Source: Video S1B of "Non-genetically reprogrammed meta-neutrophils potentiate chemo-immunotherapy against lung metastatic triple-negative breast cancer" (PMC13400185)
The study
The authors incubate isolated neutrophils with interferon gamma (100 U/mL, 12 h; called "ultra-NEs"), later also load them with the drug Abraxane, and test how they act on triple-negative breast cancer cells and in mice.

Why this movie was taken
It is part of a direct co-culture test without Abraxane. Mouse 4T1 breast cancer cells expressing mCherry (red) were plated for 12 h, then neutrophils were added at 20 per tumour cell (2×10^5 to 1×10^4). No dye is described for the neutrophils, so they are seen only in bright field (grey). Whether they are human or mouse is not clearly stated. One panel, red over bright field, Cytation 1 imager. The methods state an image every 10 min; the printed clock runs from 0 to 24, taken as hours. Scale bar 100 µm.

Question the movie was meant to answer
What happens to the tumour cells' number, shape and red signal during co-culture with these neutrophils?

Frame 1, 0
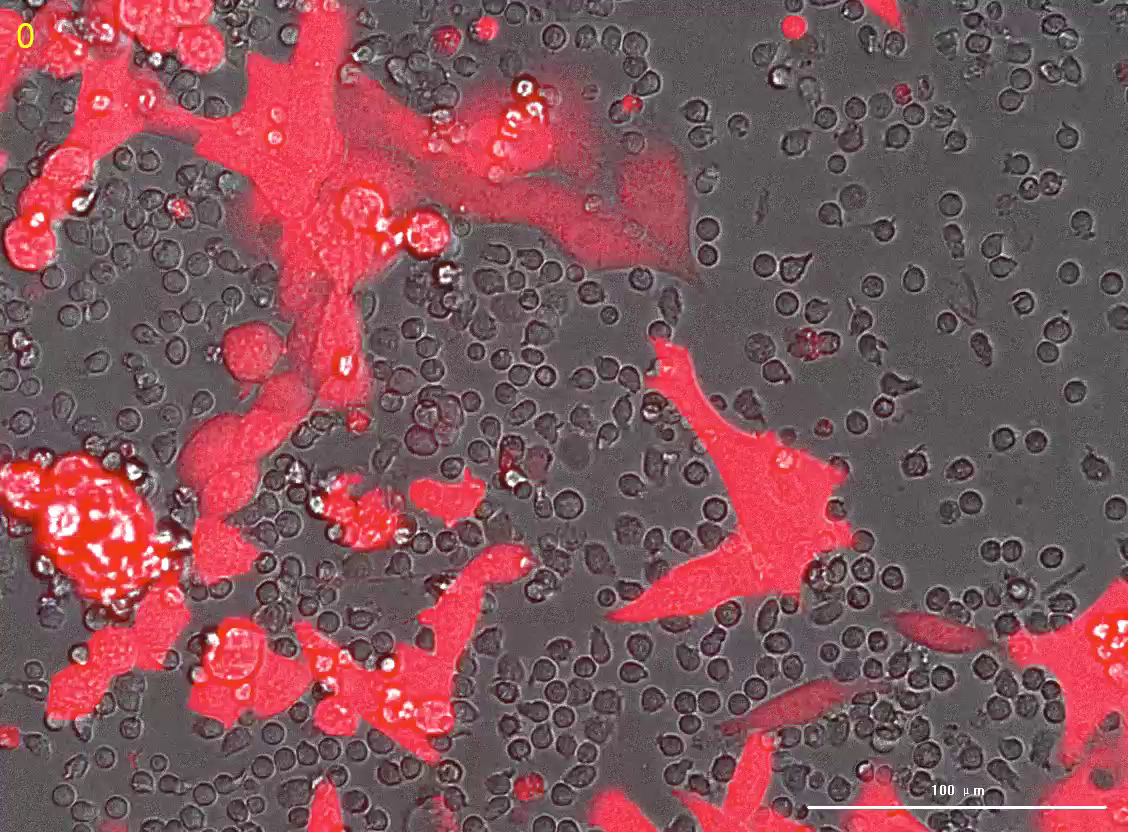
This co-culture pairs 4T1 breast cancer cells, which make mCherry throughout their cytoplasm, with unlabelled neutrophils, probably IFNγ-treated. Healthy 4T1 cells adhere, spread, migrate and divide. In other work, neutrophils kill tumour cells at close range with oxidants, granule proteases or death ligands, and IFNγ primes several of these functions. Neutrophils can also be harmless or even support tumour growth, so the test is whether contact over a day costs the tumour cells their spread shape, number or mCherry. A ruptured cell should leak its soluble mCherry, whereas an apoptotic one should first shrink into bright fragments.

At the start, most tumour cells look viable: they are flat and angular, with pointed extensions, and many join into connected islands. Their uneven mCherry probably reflects differences in expression and thickness. Rounded cells sitting on the islands could be dividing, loosely attached or dying. A large refractile clump, a lumpy shrunken cell and scattered mCherry-positive fragments suggest that some cells were already dying or detached, a baseline to subtract from later losses.

The neutrophils, about 8 µm across, have settled between the tumour cells. Most are round, but some have a drawn-out end, suggesting polarized, motile cells. Several touch tumour-cell edges and crowd the clump, though one frame cannot separate recruitment from chance settling.

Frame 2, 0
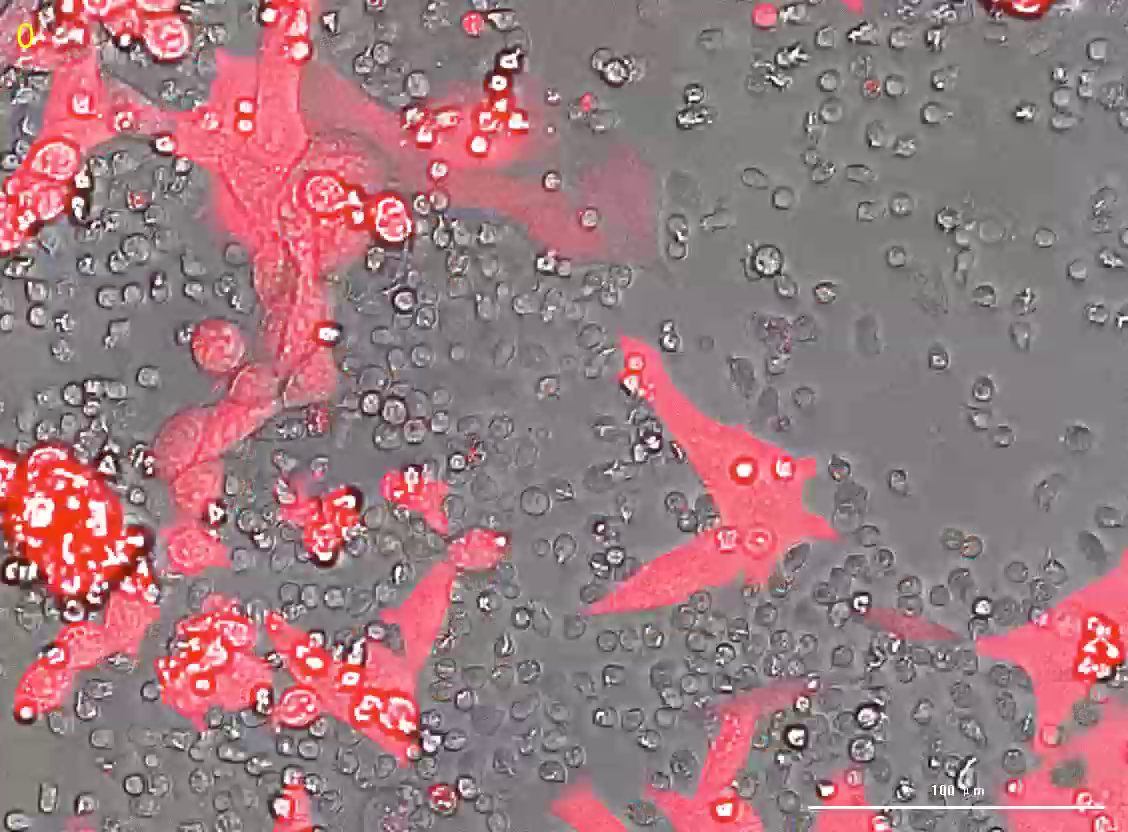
Neutrophils are now in closer contact with the tumour cells, and at least one tumour cell is changing in a way that suggests death. Round, refractile cells of neutrophil size sit over the large spread cell, where there were fewer before, so they have probably climbed onto or adhered to it. Other neutrophils look paler and less round, which fits settling and spreading, but the focus and contrast also shifted, so activation cannot be inferred.

In the lower-left island, a smooth rounded cell has become a lobed, granular mass that keeps its mCherry. This resembles apoptotic blebbing more than rupture, although clustered neutrophils on top could add to the lumpiness. The small angular cell and the already shrunken one nearby also look lumpier. Contact alone does not show that neutrophils caused this.

Most islands remain spread and attached. The paler mCherry across the field probably reflects imaging, not protein loss.

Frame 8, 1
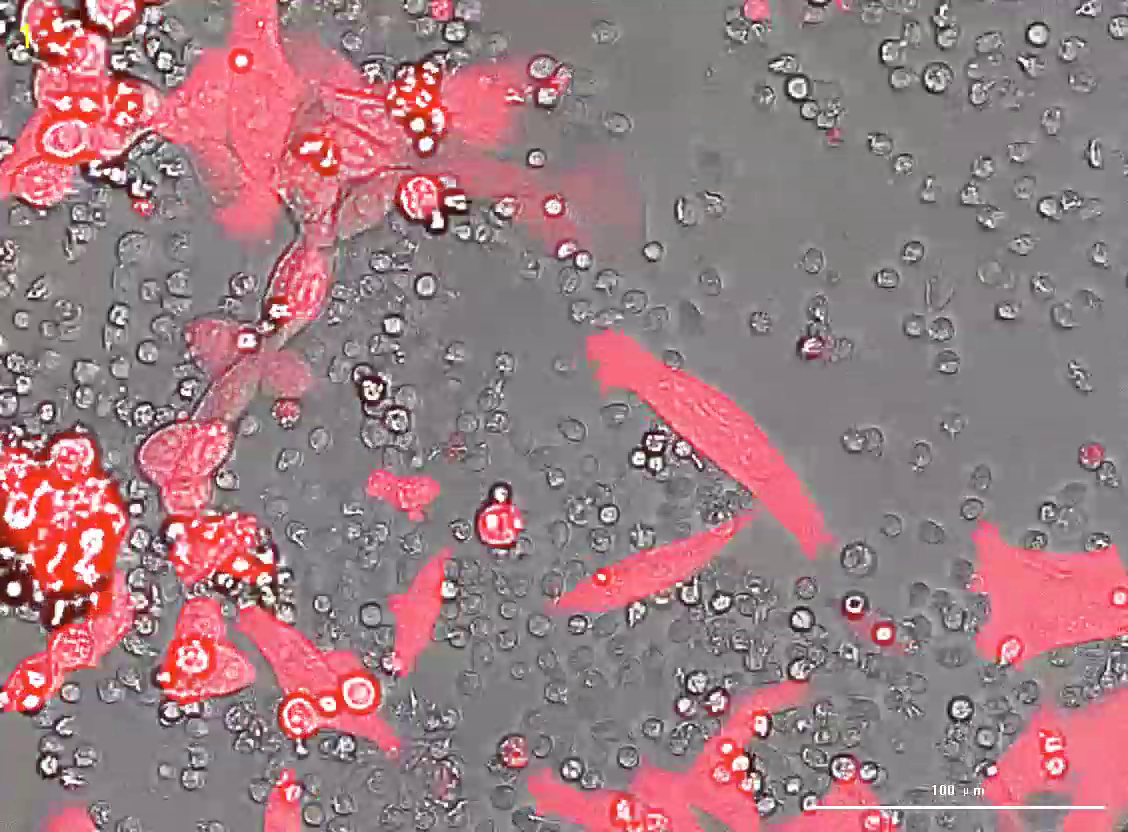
The tumour cells are mostly surviving neutrophil contact so far and are actively remodelling. The large spread cell proves to be two neighbours that slide apart until little more than their tips meet: the upper one retracts its side projections and elongates into a spindle, while the lower one stays flat. The neutrophils that sat on them, and those clustered on the spread cell to the right, have mostly moved off, leaving flat, mCherry-filled cells. These contacts were transient and caused no visible lysis.

The lobed mass I read as possible apoptosis has resolved into rounded cells on a smooth, spread one, so overlying neutrophils probably made much of that texture.

Some cells fare worse. The already shrunken cell, still covered in neutrophils, shifts to the end of the neighbouring chain, so it was loosely attached. The cell at the tip of the lower-left island's arm breaks away within one or two imaging steps and rounds up, which could be mitosis or early death; the neighbour it leaves stays spread as a small spindle. The small angular cell stays flat but lumpy. A thin, dim mCherry process retracts, leaving small refractile bodies among neutrophils, possibly a dying cell. Neutrophil causation remains unproven.

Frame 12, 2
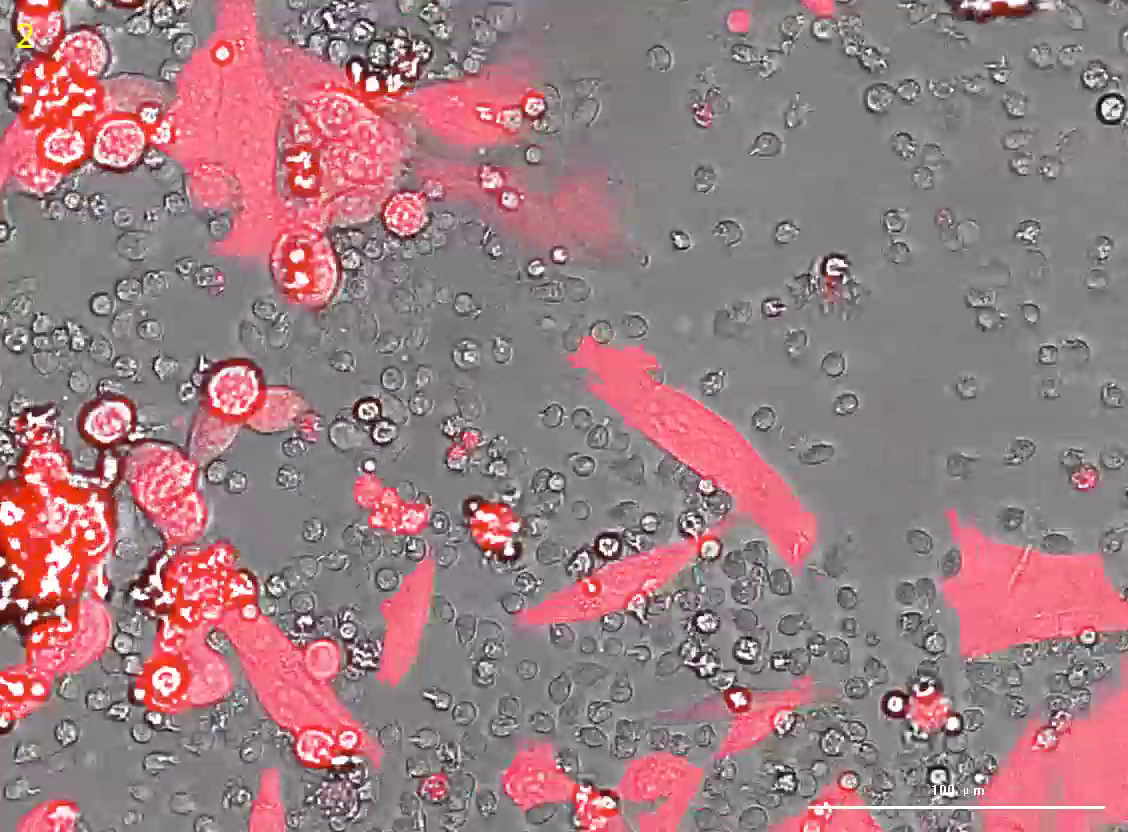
The tumour population is diverging: some cells contract or probably die, while most of the large spread cells stay flat and mCherry-filled. The chain joining the two left-hand islands breaks as its cells withdraw from either side of the gap. The upper cell shortens into a refractile oval and a thin, dim cell shortens below, so actomyosin contraction has probably outpulled weakened junctions or matrix adhesions.

Beside that dim cell, another swells into a smooth sphere about 20 µm wide. This could be mitotic rounding, but no daughters appear yet.

Death is more convincing in open space. The cell that had rounded up becomes shrunken and lumpy without dividing, favouring apoptosis over mitosis, and a small mCherry-positive neighbour splits into bead-like lobes. Near the dim process that retracted earlier, a compact mCherry body gathers with neutrophils attached. They may be injuring it or simply adhering to or clearing debris. Nearby spread cells with similar neutrophil contacts remain intact, so contact alone does not predict death.

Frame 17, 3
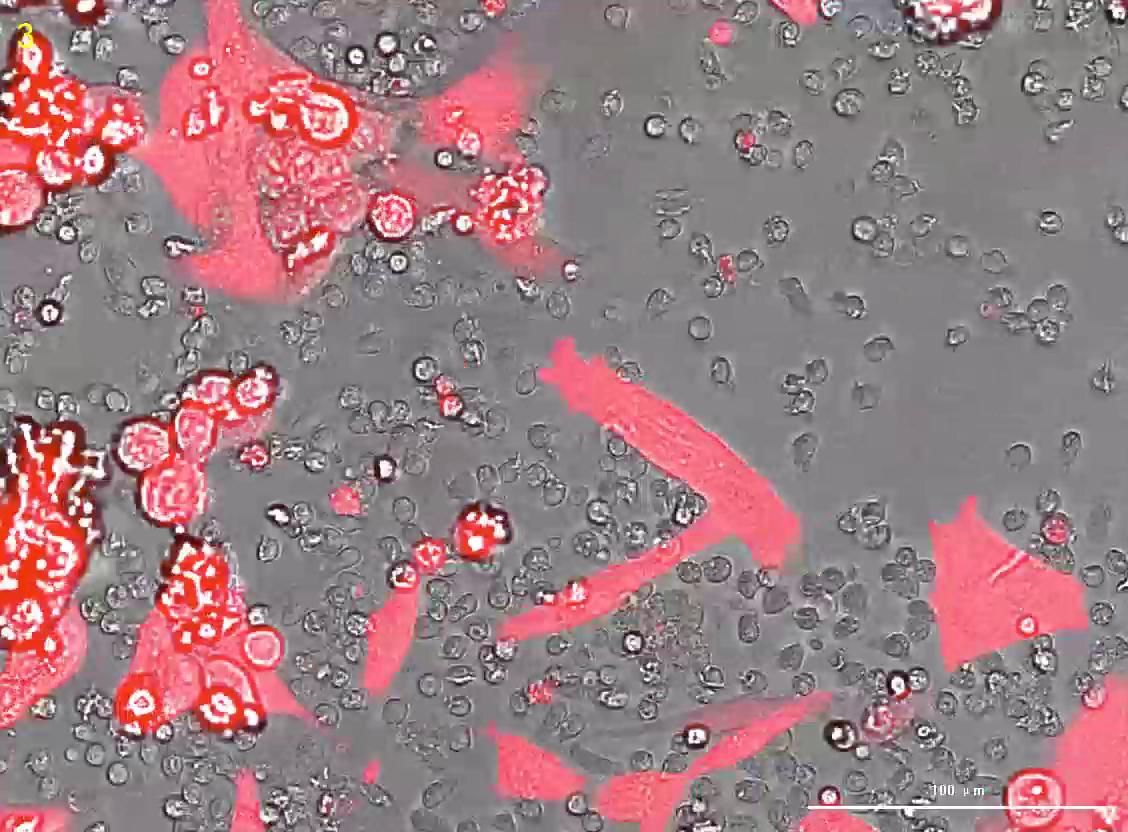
Individual tumour cells keep losing adhesion and some probably die, while most well-spread neighbours hold their shape and mCherry. At the outer edge of the upper island, the dim, flat cell retracts, rounds into a smooth sphere, then abruptly becomes a beaded mass. That order favours apoptotic contraction and blebbing, although adhering neutrophils could add some of the texture.

The smooth 20 µm sphere at the broken chain becomes two adjacent rounded bodies. This supports mitosis, but its lumpy transition leaves fragmentation possible. Below, a long spread cell keeps its length for most of the hour, then recoils sharply, drawing its rounded passenger inward. Stored actomyosin tension probably won once the tip lost its grip.

In open space, the beaded mCherry body scatters into pieces. The neutrophil-bound body farther away dims, which could reflect mCherry leakage or dispersal of debris. The large cell in the upper island instead broadens its lower edge, so protrusion continues despite nearby neutrophils.

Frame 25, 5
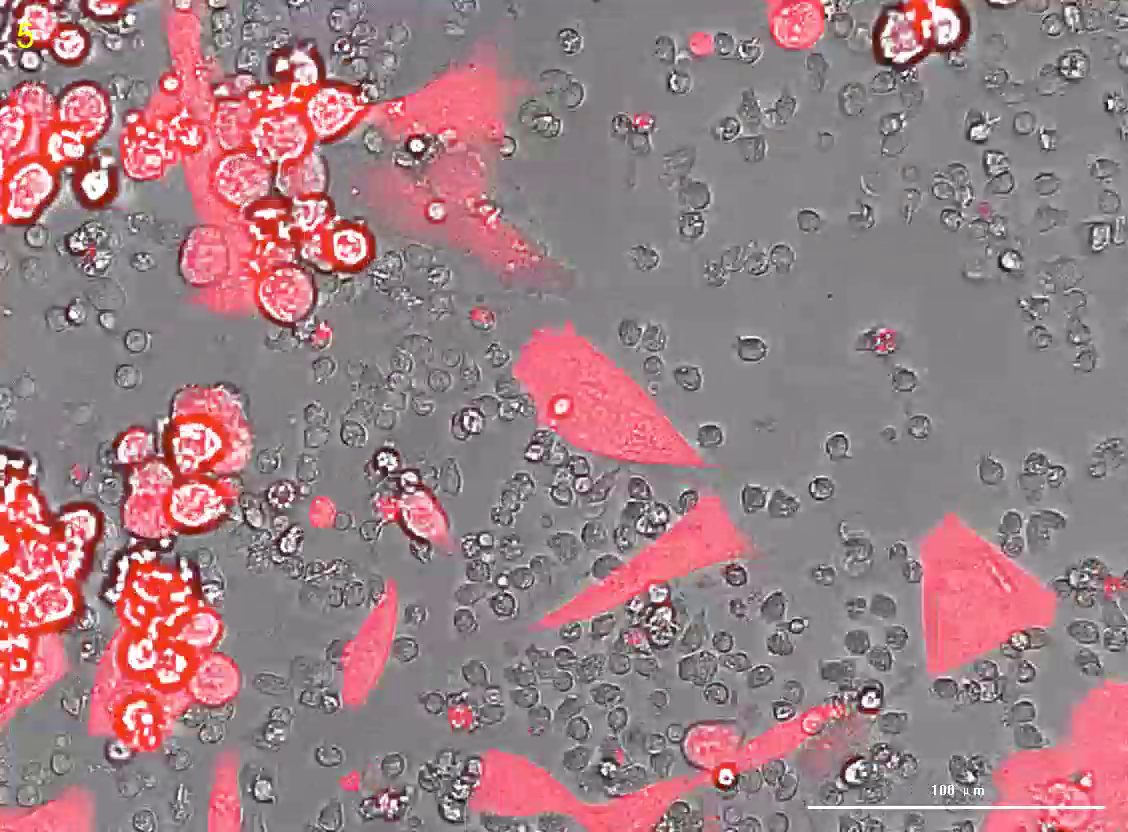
Two tumour cells I read as apoptotic recover, so those calls were wrong. The shrunken, lumpy cell in open space stays rough for about an hour, then quickly becomes a smooth sphere as a refractile cluster separates from it. It next pushes out a tip and elongates into a small spindle. The dim beaded cell beside the upper island flattens again more gradually. Reversible blebbing, adherent neutrophils or debris could explain the lumps; either way, both cells keep mCherry and can rebuild adhesion.

The upper island contracts instead. Its flat cell draws in its side and narrows, while granular mounds on top resolve into many smooth, rounded cells. Weakened matrix adhesion, some mitotic rounding, or both could produce this, but rounding alone is not death.

The two long spread neighbours hold their junction for most of the interval, then part abruptly. The upper one shortens and broadens, consistent with contractile tension breaking the contact, and both stay spread among neutrophils.

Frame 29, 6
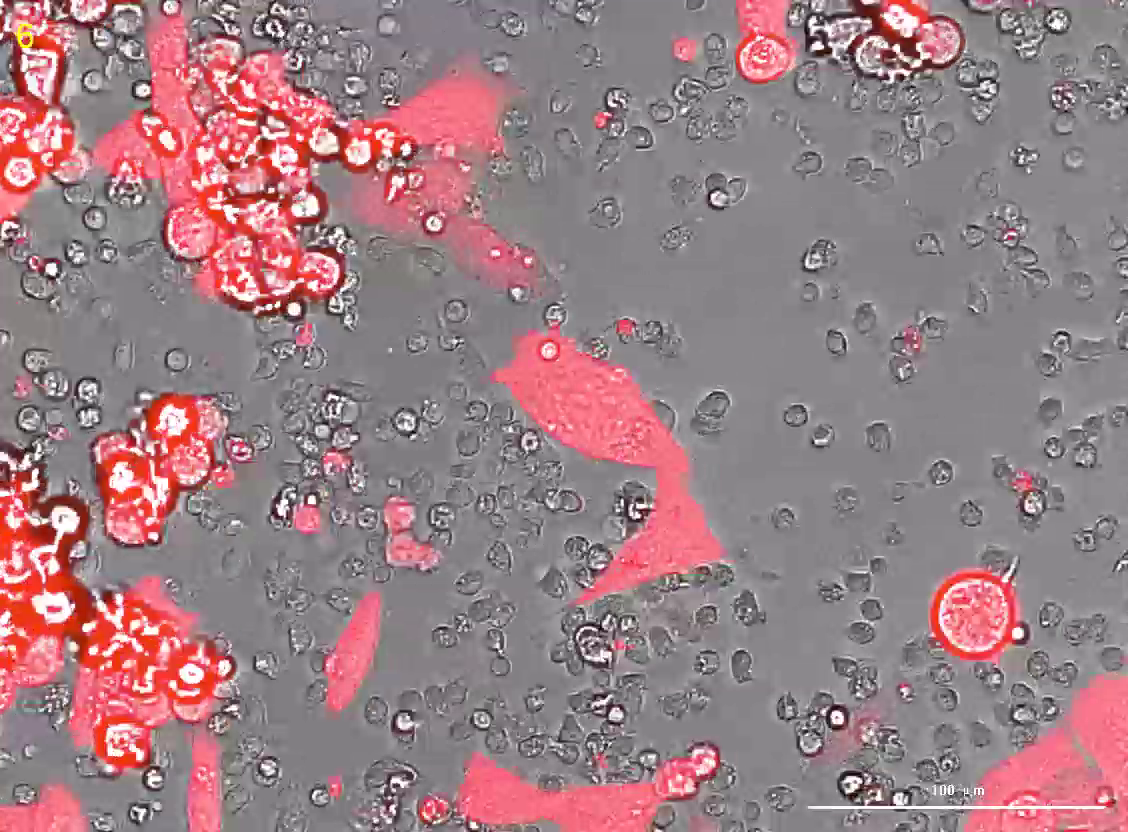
The tumour cells keep remodelling their adhesions, and one probably enters mitosis. The isolated, broad cell stays flat for at least half the interval, then quickly draws in its corners through a heart shape to become a smooth sphere about 30 µm wide. A straight, unlabelled rod about 15 µm long sticks out at its edge; it was already on or in the flat cell and turned from step to step, so it is an attached particle rather than a retraction fibre. The cell keeps mCherry and shows no blebbing, so cortical tension for mitotic rounding fits better than apoptosis, but only daughters would confirm it.

The two spread neighbours that parted now reconnect: their tips meet and widen into a bridge while the lower cell's tail shortens, so the earlier separation was reversible.

Below them, the long process collapses abruptly, leaving lumpy mCherry bodies that settle as two small lobes; recoil, injury or both are possible. The recovered spindle becomes two connected bodies that flatten, which could be division or a bilobed shape.

The lower-left island extends a flat edge beneath its lumpy mound, so it still has adherent cells despite neutrophil contact.

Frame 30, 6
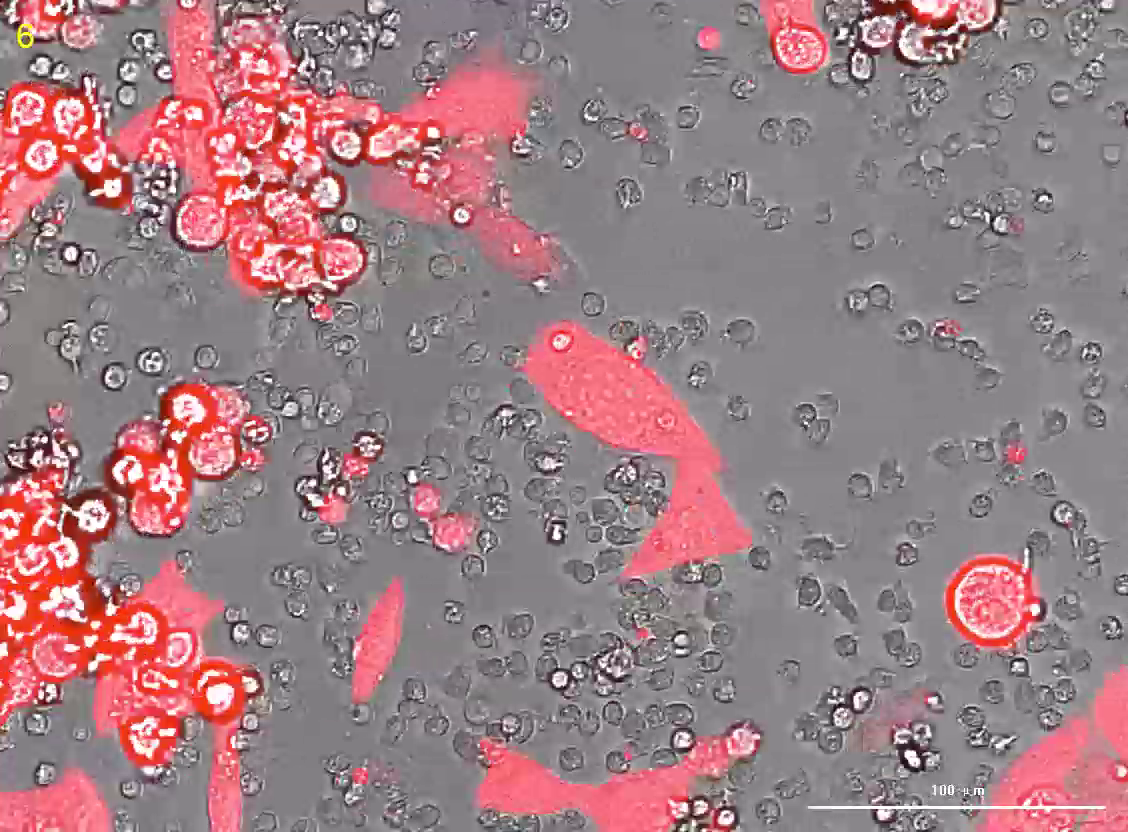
The tumour population stays largely intact over this short step, with small local changes in adhesion. The isolated sphere, still about 30 µm wide, holds its smooth outline, its mCherry and the unlabelled rod attached at its edge. Persistent rounding without blebbing or leakage fits mitosis, but no cleavage furrow or daughters have appeared, so arrest or simple detachment remain possible.

At the lower-left island, the flat edge becomes broader and more pointed, probably through actin-driven protrusion. The mound above resolves into several rounded cells, so much of its granular look probably came from overlap and focus rather than fragmentation.

The small bilobed cell contracts instead: its flattened parts become two rounded bodies, about 10 and 14 µm wide. Division remains possible, but unequal size and lost spreading also fit fragmentation or weak adhesion.

The two reconnected neighbours stay in contact as the lower one's tail shortens slightly. Neutrophils touch many of these cells, with no matching wave of lysis.

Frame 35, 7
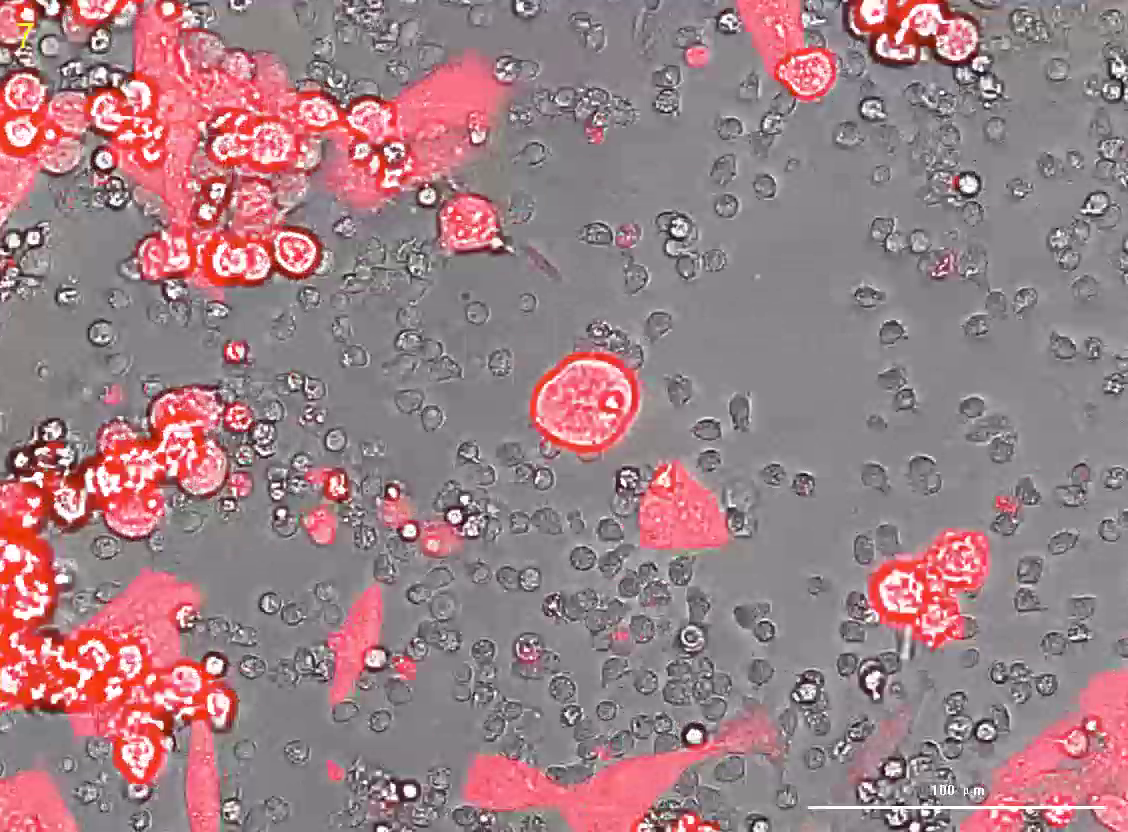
The isolated sphere leaves its rounded state abruptly, either by abnormal division or by death. It bursts into an irregular, many-lobed mass within about one imaging step, then compacts more slowly into three main bodies, roughly 15 to 20 µm wide. A multipolar division with vigorous cortical blebbing is plausible for such a large cell, but apoptotic fragmentation fits too. All three keep mCherry, so simple rupture is unlikely; respreading would support daughters.

The upper reconnected neighbour stays flat for most of the interval, then quickly becomes a smooth sphere about 35 µm wide, probably entering mitosis. Its bridge breaks, and the lower cell pulls in its tip and tail. At the upper island, a flat arm also rounds up, leaving a thin mCherry strand, probably a retraction fibre or torn process.

The collapsed process below flattens again into a tapered extension, weakening my injury reading. The small bilobed cell looks dimmer and rougher, with refractile cells attached, so its decline may be real. Neutrophils remain nearby throughout, without synchronous tumour-cell loss.

